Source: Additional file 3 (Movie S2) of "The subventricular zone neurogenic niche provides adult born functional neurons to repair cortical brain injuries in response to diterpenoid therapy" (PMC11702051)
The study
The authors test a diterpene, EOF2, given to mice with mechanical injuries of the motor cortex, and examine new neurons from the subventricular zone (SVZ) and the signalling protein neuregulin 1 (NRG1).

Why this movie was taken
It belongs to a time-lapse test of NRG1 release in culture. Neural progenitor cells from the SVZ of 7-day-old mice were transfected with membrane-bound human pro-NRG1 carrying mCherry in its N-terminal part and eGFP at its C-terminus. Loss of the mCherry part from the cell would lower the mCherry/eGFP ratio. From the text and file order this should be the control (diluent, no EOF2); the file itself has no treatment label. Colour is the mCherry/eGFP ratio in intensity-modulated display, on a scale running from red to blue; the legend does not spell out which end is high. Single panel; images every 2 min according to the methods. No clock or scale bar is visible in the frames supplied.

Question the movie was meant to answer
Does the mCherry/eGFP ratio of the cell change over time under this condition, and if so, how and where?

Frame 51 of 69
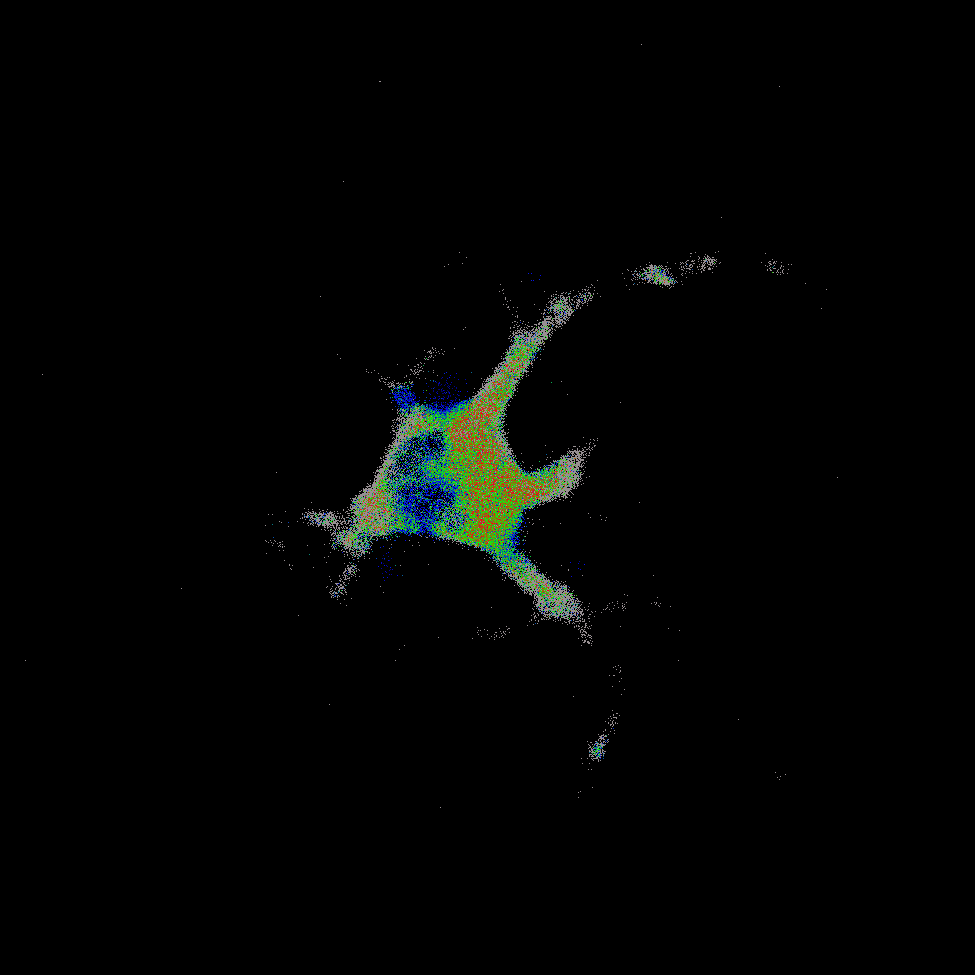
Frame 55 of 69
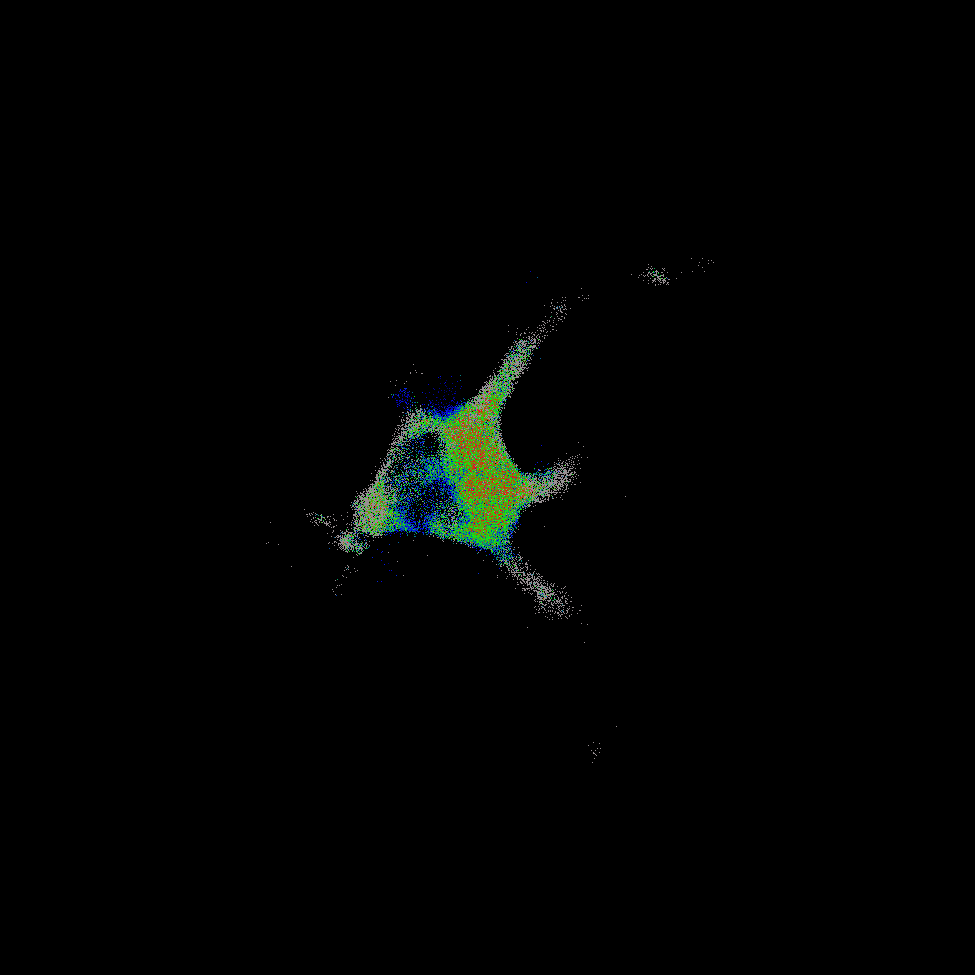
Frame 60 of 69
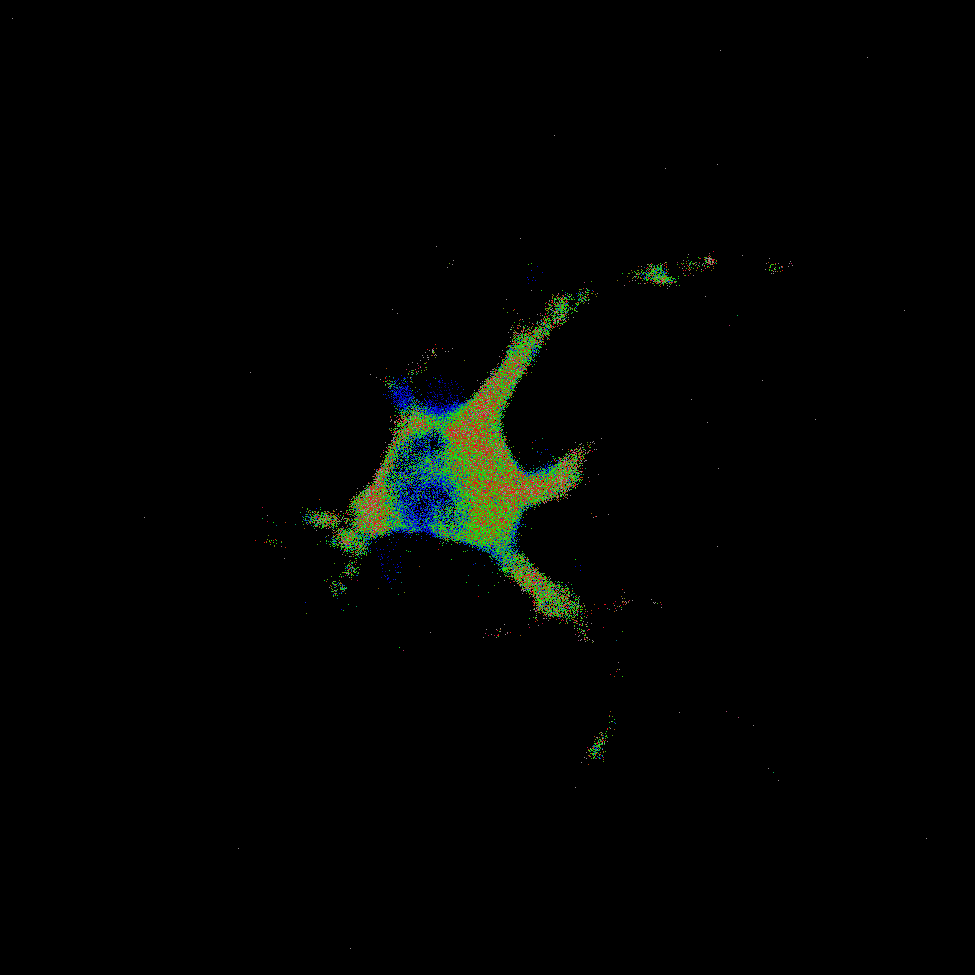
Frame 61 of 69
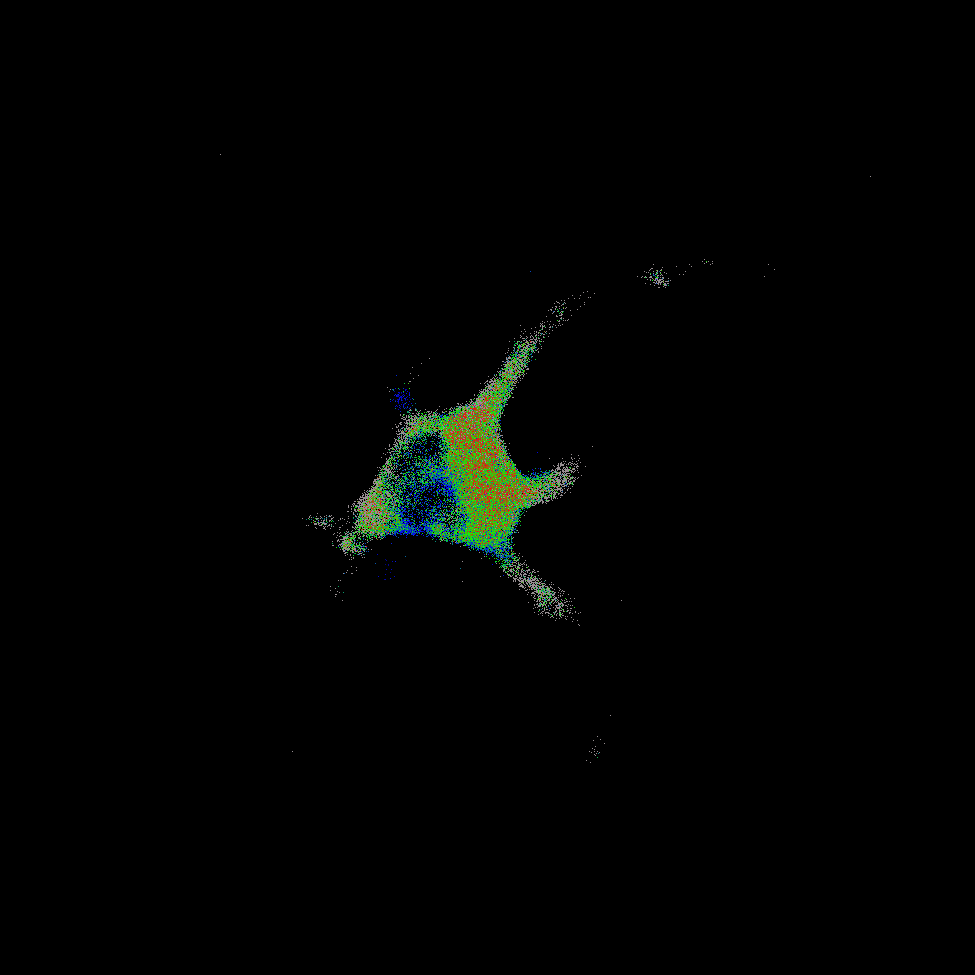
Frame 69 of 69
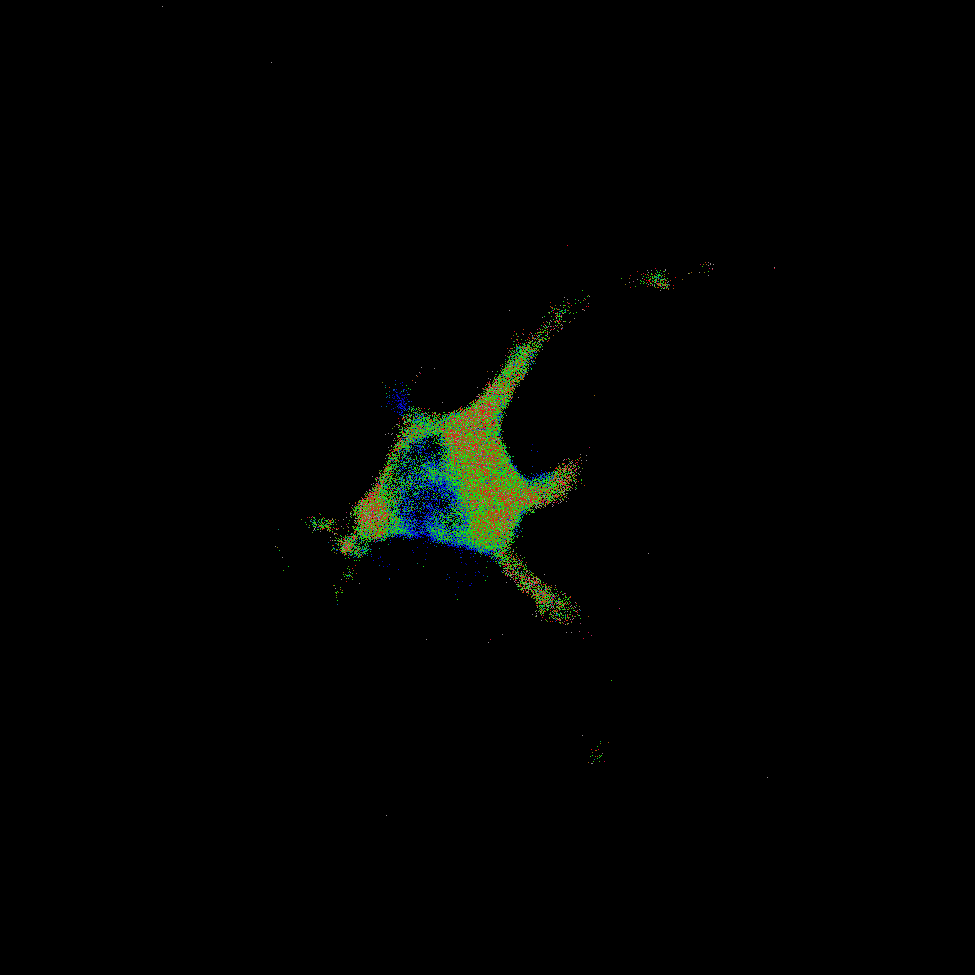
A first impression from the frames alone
The low-ratio crescent on the soma margin disappears together with the round body touching it. Seen: through frame 60 a compact band with the nuclear-side value lines the upper concave margin, directly against the faint round body. In frame 61 the body is gone, and the band is missing or strongly reduced. In frames 63-69 the margin there is mostly mid-scale or unmapped, even when the arbor is dense. The notes record the loss of the body but not the linked loss of the crescent. Inference: the low value there was probably not a stable membrane domain of this cell. The body may have added eGFP-channel light with little mCherry, for example as an autofluorescent or weakly green neighbouring cell. Alternatively, a real contact site held cleaved eGFP tails and ended when the neighbour left. The first reading would warn that other low-ratio patches may be overlap artefacts; the second would be contact-dependent NRG1 processing.

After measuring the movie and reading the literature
Green round neighbour probably faked a low-ratio cell edge
In one control cell, a low red-to-green patch on one edge vanished within one frame when the round body touching it left, most likely because that body's own green light lay over the edge, though the separate colour channels needed to prove this are not supplied.

What cannot be shown comes first. The movie gives only ratios, so the green and red light at the margin cannot be separated, and a geometric test of the overlap was inconclusive. The evidence is one departure in one cell.

The control movie follows a neural progenitor carrying neuregulin with a red tag outside and a green tag inside; a low red/green ratio would suggest that the outer part had been cut off. The first reader saw a low-ratio crescent on the upper soma margin vanish together with a round body touching it. The pixels confirm this. The crescent's median ratio was 1.12 in frame 60 and 1.78 in frame 61, and stayed at 1.62-1.91. Relative to the soma it averaged 0.59 before, with no fading over frames 40-60, and 0.90 after. Body pixels fell from 275 to 30 in the same step, while the soma, two other margins and a small corner body did not change. One very sparse earlier frame, 23, also reached 0.82, but 39 dense earlier frames never exceeded 0.67.

The best explanation is added light from another object, at about 0.8. Figure 10E shows this cell in both colours at time zero, and the upper body is a bright green ball against that margin. The crescent covers the same stretch of edge and grades inward over 12-15 pixels; afterwards the profile is nearly flat.

Three results temper this. The body's ratio is 0.4-0.6, so it is not purely green. It kept its place beside the cell for 60 frames while the whole field drifted, so it may have been attached. A second green ball, which left near frame 36, is not a clean control: it lay mostly off the margin and part of it stayed. A real contact patch of cleaved tails remains possible at about 0.07, and a bleb of the cell itself at about 0.08.

The practical weight is small. The patch shifts the displayed mean ratio by 1-2% and so gives no reason to doubt the paper's statement that controls show no fall. In the EOF2 movie a dark-blue cap persists but never leaves, so the event could not be tested there.

The paper shows the green bodies but does not discuss them in the passages found, and its supplement does not cover this assay. The nearest known work describes false ratios at cell edges from background subtraction. What is left as new is only this single instance, most likely an ordinary overlap artefact.

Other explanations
1. Real contact domain with cleaved eGFP tails that disperse on departure: about 0.08. For: same time and place; the body stayed beside the cell for 60 frames, so adhesion is plausible; 2 min could allow membrane tails to spread (inference). Against: a strongly green body touches the edge, so overlap needs no extra process; graded cap 12-15 px deep. Not excluded: no raw channels or inhibitor.
2. Bleb or piece of this cell, eGFP-rich, then lost: about 0.08. For: constant position by the cell, a small low-ratio corner body next to it, some red signal. Against: a similar green ball lies apart from the cell. If it was a bleb, the crescent could still be overlap.
3. Threshold, display or focus change at frame 61: about 0.03. For: sparse frames alone can push crescent/soma to 0.82 (frame 23). Against: frame 62 is 93% filled and still 0.91 of soma, and the corner body persists.
4. Edge division artefact alone (as in PMC8418531): about 0.01. The change occurs only where the body was.

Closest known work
Nearest: PMC8418531 (opened, passages): background subtraction and division by weak signal create false ratio gradients at cell edges. Same: a false ratio at an edge. Differs: here a separate green object is the likely cause.
PMC4929465 (opened, passages): the original mCherry-NRG1-GFP sensor; background subtracted, whole-cell averages, stable control ratio, real low-ratio change in protrusions after PMA. No departing body in the passages read.
PMC7176668 (opened, passages): same group's HEK293T version; whole-cell areas, background-subtracted ratio images; no neighbour effect in the passages read.
PMC12367299 (opened, passages): added autofluorescence and background bias sensor readings in lifetime imaging; same additive principle.
PMC5370147 (abstract only): glutamate-dependent NRG1 shedding; no contact imaging in the abstract.
Left as new: only this one unreported instance in this movie.

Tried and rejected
Disc fit to predict the overlap: centre slid into the soma; not used as proof. Body against crescent position, frames 1-60: r = 0.29 with the body nearly still; uninformative.
Lower round body as a control, now withdrawn as evidence for overlap: it mostly left at frames 35-36 and the nearest margin bins changed little (x 405: 0.49 -> 0.49; x 420: 0.57 -> 0.51; x 390: 0.59 -> 0.62). But it lay mostly off the margin, a small blue remnant stayed (x about 380-395), and the composite shows green between it and the cell.
Does the patch overturn the control result? Leaving it out changes the displayed pixel-mean ratio by about 1-2% before frame 61 and about 0.3% after; the authors' intensity-based average cannot be recomputed. Does overlap explain the EOF2 fall? Dark-blue share 0.17-0.33 without clear trend; not established.
Scripts without output (19, 32) were rerun; two drift checks used wrong windows (the distal windows in 38 and 39) and were replaced by a check.

